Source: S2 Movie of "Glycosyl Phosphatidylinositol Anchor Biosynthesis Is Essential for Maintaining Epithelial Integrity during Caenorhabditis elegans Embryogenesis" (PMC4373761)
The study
The authors use a temperature-sensitive missense allele, pigv-1(qm34), to ask what GPI-anchored proteins do in the C. elegans embryo. PIGV-1 is an enzyme that helps build the GPI anchor, a glycolipid that tethers some proteins to the outer face of the plasma membrane. Live embryos are followed by 4D microscopy.

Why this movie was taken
It shows a pigv-1(qm34) embryo during epidermal morphogenesis, starting at epidermal enclosure; S1 Movie is the wild-type counterpart. The embryo expresses AJM-1::GFP, which marks the apical junctions of epithelial cells; here the signal is dark on a light background. Single panel, spinning-disk confocal, probably a maximum intensity projection of the epidermis as in the matching figure. Parts of other embryos are visible at the edges. The printed clock runs from 0 to 150 min over 26 frames, so about 6 min apart if evenly spaced. Filming was probably at the restrictive 25 °C, but this is not stated for the movie. No scale bar is given.

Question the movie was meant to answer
How do the epidermal cells and their junctions behave during morphogenesis when pigv-1 is mutated?

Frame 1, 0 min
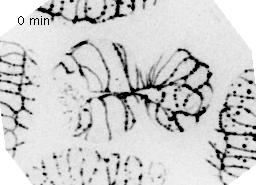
The epidermis of this embryo is closing over its belly, and we appear to be looking at the ventral side. Normally, sheets of epidermal cells spread from left and right over the underlying neuroblasts: anterior leading cells meet first, then the pocket cells behind them draw together, probably by an actin purse-string. Cadherin-based adhesions and the more basal DLG-1/AJM-1 complex then seal the contacts, and actomyosin contraction squeezes the ball of cells into a worm, loading every junction.

PIGV-1 acts in the ER, adding a mannose to the GPI anchor, so the mutation should leave many anchored proteins poorly delivered to the cell surface. These include the worm ephrins, which are known to act in neuroblasts to support enclosure. The test is whether the epidermis can close, hold together and elongate without them.

Here the two flanks have already come together along part of the midline, where AJM-1 is dense. Several cell borders converge there, as expected of cells narrowing their ventral tips. A lens-shaped opening remains toward the probable tail, and the two edges are still apart toward the probable head. Many lateral borders carry AJM-1 as beads, which could reflect junctions still maturing; one frame cannot show a defect.

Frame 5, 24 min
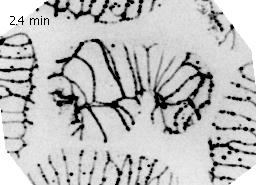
The epidermis is sealing its remaining ventral gaps and starting to bend the embryo. The lens-shaped opening near the tail shrinks to a small loop by 12 min and then to a dense AJM-1 knot. This fits pocket cells being drawn together and crowding their junctions, although purse-string actin is not labelled. At the head, scattered puncta gather into thick AJM-1 clusters, mostly after 12 min, probably as anterior epithelial cells assemble and align their junctions. Many lateral borders also become more continuous, so the earlier beading looks at least partly like immaturity. So far, reduced GPI anchoring has not prevented most of this closure.

By 24 min the midline signal is interrupted just in front of the knot, where neighbouring borders fan out. That spot suits the comma-stage ventral fold, with the seam dipping below the imaged planes as the body flexes and rolls. A tear cannot be excluded, but no leaking cells or collapse is visible.

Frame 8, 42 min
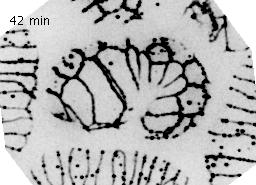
The embryo is rolling onto its side as its body flexes, so the epidermis is passing from enclosure into early elongation, roughly the comma stage. The sealed ventral seam ahead of the fold moves to the embryo's margin, and a row of compact cells, probably seam cells, comes into view along the flank by 36-42 min. Ventral cells between this row and the fold are wedge-shaped, with borders converging on the inner curve, as expected when the belly side shortens relative to the back.

In wild type, seam-cell actomyosin supplies much of the squeezing force, and junctions pass it between cells. These seam cells are still short and broad, so elongation has barely begun. AJM-1 is now nearly continuous along many seam-ventral borders, further evidence of junction maturation.

Border ends fade inside the deepening fold, favouring concealment over a tear, although a hidden breach remains possible. No cells visibly spill out, so the mutant epidermis appears to withstand this first bending.

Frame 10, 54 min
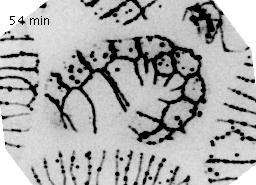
The embryo keeps rolling, so its flank now faces us and elongation is only starting. By 54 min the seam row has moved inward from the dorsal margin, and thick seam-seam and seam-dorsal borders come into view. The sealed ventral seam behind the head thins to a faint arc at 48 min and is gone at 54 min. Because the whole flank shifts ventrally with it, rolling out of view explains this better than junction loss.

The seam cells remain broad, and the tail advances only slightly, so actomyosin has probably produced little net squeezing yet. Their AJM-1 borders are continuous, giving that tension an intact path between cells.

One small cell sits on the ventral side of the row, while its two neighbours touch above it. Counting along the row places it as V3, with V4, V5, V6 and T behind it, so it is probably a seam cell pushed out of line. It is too early for a Q neuroblast, which V5 produces only late in the threefold stage (PMC4764590). In the wild-type movie, S1, the seam cells stay in single file at the equivalent view, so this may be a local defect, or variation between embryos. AJM-1 puncta inside seam cells occur in S1 too and need not reflect the mutation. No rupture is visible, though the fold still hides part of the belly.

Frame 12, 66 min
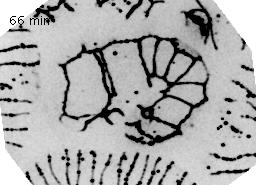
The embryo has rolled back, turning its ventral epidermis toward us and hiding the seam cells. Little changes until 60 min; by 66 min the seam row has gone over the dorsal margin, apparently leaving its border with the ventral cells as the outer outline. The doubled border between two broad anterior ventral cells persists, so these are the same cells seen at a new angle. Early muscle twitching could cause such a jump, but so could passive shifting in the eggshell.

This view tests the hidden junctions. Ventral borders that faded into the fold at 54 min now run as continuous AJM-1 lines to ventral ends crowded on the inner curve, and AJM-1 reappears at the ventral edge of the head. Concealment therefore explains most of the earlier loss, though the fold's floor still lacks clear borders. A small ring near the tail may be the forming rectal opening or crowded junctions. The ventral cells visible here remain joined, with no rupture seen; the roll prevents judging elongation.

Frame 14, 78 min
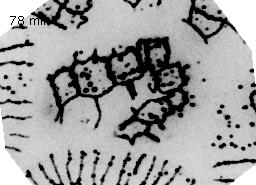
The seam cells around the bend have become crowded and misaligned, so the force they generate is probably no longer spread evenly along the row. Until 72 min the embryo only rolled a little further ventrally, dimming its outer seam-ventral border. By 78 min the flank faces us again, and the seam row steps sharply at the bend: one cell is squeezed to a narrow strip, and the next lies out of line. Its AJM-1 borders are thick and jagged, with short spurs dorsally and many large puncta inside the cells.

The step falls near where the probable V3 cell already lay out of line at 54 min, so uneven contraction around a misplaced cell may have exaggerated an earlier fault. A brief shortening of the body could also crowd the cells, and movement while the image planes were collected could double some borders. The roll itself is not the explanation: the wild-type movie, S1, shows a comparable flank view at 90 min with the seam cells in a smooth, single file. Those cells carry puncta as well, so the puncta are not a sign of damage.

Most seam cells keep closed AJM-1 outlines and no breach or escaping cell is visible, so neither wholesale junction disassembly nor a rupture is shown. AJM-1 cannot report whether the membrane, or its attachment to the cortex, is failing.

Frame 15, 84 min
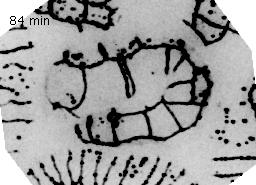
The embryo rolls its ventral side back toward us, and most of its belly epidermis looks smooth and loaded. Ventral cells along the tail have nearly straight AJM-1 borders that meet a continuous seam-ventral border on the outer curve, with a compact cell, probably a seam cell, still outlined there. A large tear would be expected to let the sheet retract, so none seems likely. The seam junctions have rolled mostly out of view, however, and what remains of them along the outer bend is still thick and lumpy, so the crowding at 78 min may be hidden more than relieved.

The tail now reaches farther forward, about four-fifths of the way from the bend to the head end, with several ventral cells lined up along it. Rotation exaggerates this, but the wild-type movie, S1, shows nearly the same reach at 96 min, having closed its belly about 12 min later. Early elongation therefore seems to be keeping pace, implying that actomyosin force is still being transmitted between cells.

The doubled anterior border now parts near its ventral end, suggesting two closely spaced junctions around a thin strip of cell; S1 has the same doubled border, so this is normal anatomy. Borders at the bend still end inside the fold, so a small hidden breach remains possible.

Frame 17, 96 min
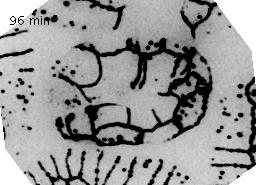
The embryo is twisting as its tail advances, but its epidermal cells show little new stretching along the body. The anterior ventral borders shift back toward the bend over both intervals, whereas the tail moves forward only after 90 min. Tail ventral cells keep nearly the same spacing as at 84 min, so the body has probably slid around the fold and rolled rather than grown much longer. Early muscle contraction could do this, as could passive movement in the eggshell.

The doubled anterior border closes around a blunt ventral tip at 90 min, with a short stretch of AJM-1 running headward from it, probably ventral midline junction. This supports a thin strip of one cell rather than a tear. The tip and midline stretch are out of view again by 96 min.

The roll brings seam cells inward along the tail and bend by 96 min. One in the tail is spindle-shaped and more than twice as long as wide, much like its counterpart in the wild-type movie, S1, so some actomyosin-driven elongation has occurred there. Around the bend, by contrast, AJM-1 borders are thick and crowded at 90 min and jagged at 96 min, where S1 has a smooth curve of cells at 96 min. The disorder seen at 78 min therefore looks lasting and local to the bend, hidden or revealed by rolling, rather than a brief twitch.

Inner tail borders fade as they turn into the fold, but the visible sheet stays joined; a hidden breach remains possible.

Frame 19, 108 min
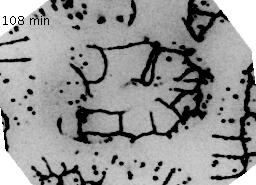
The embryo rolls its belly back toward us, showing more of the sealed ventral seam, while its tail approaches the level of the head end. Most of the turn is over by 102 min, when the tail seam cells slip over the outer margin. The foremost tail border then lies almost level with the head end, so the body is close to twofold, although rolling exaggerates this. The blunt ventral tip that joins the doubled anterior border comes back into view, and the stretch of ventral midline AJM-1 running headward from it reappears, then partly fades by 108 min.

Tail ventral cells are modestly longer along the body, and one shows nearly straight AJM-1 borders on all four sides. With rotation confounding this, some actomyosin-driven elongation is likely. The scalloped seam-ventral border points outward where stubs, probably seam-seam junctions, meet it, consistent with tension.

Around the bend, jagged junctions persist in this more ventral view and the ventral cells there are narrow and crowded, further evidence that the bend is not elongating like the tail. Buckling or oblique viewing could contribute. Several borders still end inside the fold, leaving a hidden breach possible.

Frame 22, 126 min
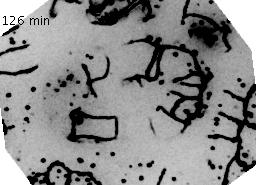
The tail pushes forward beneath the head and then slips partly back, so elongation has made almost no net progress since 108 min. Its end ventral cell stretches along the body by 120 min, when tail seam cells also roll into view, but by 126 min is back near its 108 min length. Such reversible change suggests twisting, perhaps from muscle contraction, more than steady actomyosin squeezing. The wild-type movie, S1, began less fully enclosed, yet by 126 min has passed twofold with smooth, elongated ventral cells. This embryo kept pace at first and has now fallen behind. The bend is still crowded, with jagged seam junctions.

AJM-1 now nearly vanishes from the ventral cells between the tail tip and bend, leaving one faint stub, and part of the head's outer border has been missing since 114 min. Meanwhile larger puncta begin to cluster in the head. These regions may have sunk below the imaged planes. A rupture is also possible, but neighbouring cells keep closed outlines without obvious recoil, and no contents visibly escape. If those borders stay missing once the embryo rolls back, a breach becomes more likely.

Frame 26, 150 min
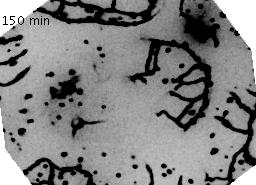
The embryo has stopped making net progress in elongation: the tail knot stays near its 126 min position and the cells around the bend barely lengthen. The wild-type embryo in S1 is about threefold by 150 min, so this is a real stall. At 132 min the missing tail borders return, outlining two ventral cells end to end and a third border beyond, so that loss was mainly concealment.

The missing outer border of the head does not return with them. The sides of the tail cells fade from 138 min, and the head's branched junction thins, breaks into beads at 144 min and is nearly gone at 150 min, while AJM-1 in the bend stays strong, arguing against general bleaching. Sharp puncta remain near the vanished head junction. Over the same period, head puncta gather into a dense clump with growing diffuse signal around it. The head and tail may be sinking or rolling away, with deeper anterior junctions coming into the projection, but local junction loss or collapse of the head epidermis is now a serious alternative.

AJM-1 reports junctions, so a cell could also tear through its membrane while its borders persist. Weak membrane or membrane-cortex attachment, from reduced GPI anchoring, would fit a stall with junctions intact at the bend. In the companion pigv-1(qm34) movie, S4, the authors attribute elongation arrest to rupture at the anterior. That makes an anterior failure plausible here, but no breach or escaping cell is visible.

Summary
A *C. elegans* embryo becomes a worm when its epidermis seals over the belly, then squeezes the body lengthwise by actomyosin contraction passed from cell to cell through junctions. PIGV-1 helps make the GPI anchors that hold some proteins on the cell surface.

In this mutant, the flanks had partly met at 0 min, and the remaining posterior ventral gap closed to an AJM-1 knot by 24 min. Beaded lateral borders became largely continuous by 42-54 min as the body folded, much as in the wild-type movie, S1. One seam cell, probably V3, already lay out of line at 54 min. The tail advanced beneath the head at a near-normal pace to 84 min and lay almost level with the head end by 102 min, close to twofold, though rolling exaggerates this. From 78 min the seam junctions around the bend were crowded and jagged whenever they were in view, while the tail cells stayed smooth and lengthened modestly.

From 108 to 150 min, elongation made no clear net progress, whereas the wild-type embryo reached about threefold. Junctions around the bend persisted. Tail borders vanished, returned at 132 min and faded again; the head's outer border, missing from 114 min, never returned, and head AJM-1 gathered into a clump.

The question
This movie answers it partly. Ventral closure and junction maturation occur with reduced PIGV-1 function (0-54 min), and largely continuous AJM-1 outlines persist through bending (54, 78 and 108 min). Wholesale junction disassembly is therefore unlikely to come first. Compared with S1, the mutant differs in its disordered bend and in stalling near twofold. Why it stalls is not shown. Rolling or sinking explains the tail's earlier loss, but the lasting loss of head borders could be local failure. In S4, a pigv-1(qm34) embryo with HMP-1::GFP, the authors report arrest through rupture at the anterior; that makes the same fate plausible here, but no breach is visible by 150 min. AJM-1 does not report membrane integrity, so a membrane or cytoplasmic marker would be needed to find where and when the tissue fails.

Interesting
1. A disordered bend. Seam junctions around the bend stay thick and jagged from 78 min. S1 is smooth there at 96 min, and S4 also shows ragged junctions at the bend. I am fairly sure this is lasting rather than a twitch, but each genotype is represented by very few embryos, and the cause is a guess: uneven contraction, or an epidermis that resists bending poorly. Image many embryos of each genotype with labelled epidermal actin, and repeat with muscle myosin depleted.

2. A seam cell out of line. The probable V3 cell is displaced ventrally from at least 54 min, before the bend looks disordered. It may mark where tension later becomes uneven, or be chance variation. My confidence in its position is high and in its importance low. Score seam alignment before elongation in many mutants and ask whether it predicts where the row buckles. The puncta inside seam cells, in contrast, are also seen in S1 and need no mutant explanation.

3. Neighbours may differ in outcome. At 132 min repeated, displaced junction outlines in the embryo above suggest that it moved during imaging, and by 150 min it has long, narrow epidermal cells, whereas another nearby has a dense AJM-1 mass. If they share the genotype, which is not stated, outcomes may vary; stage or viewing depth could also explain this. My confidence is low. Genotype and track many embryos, scoring elongation and leakage.

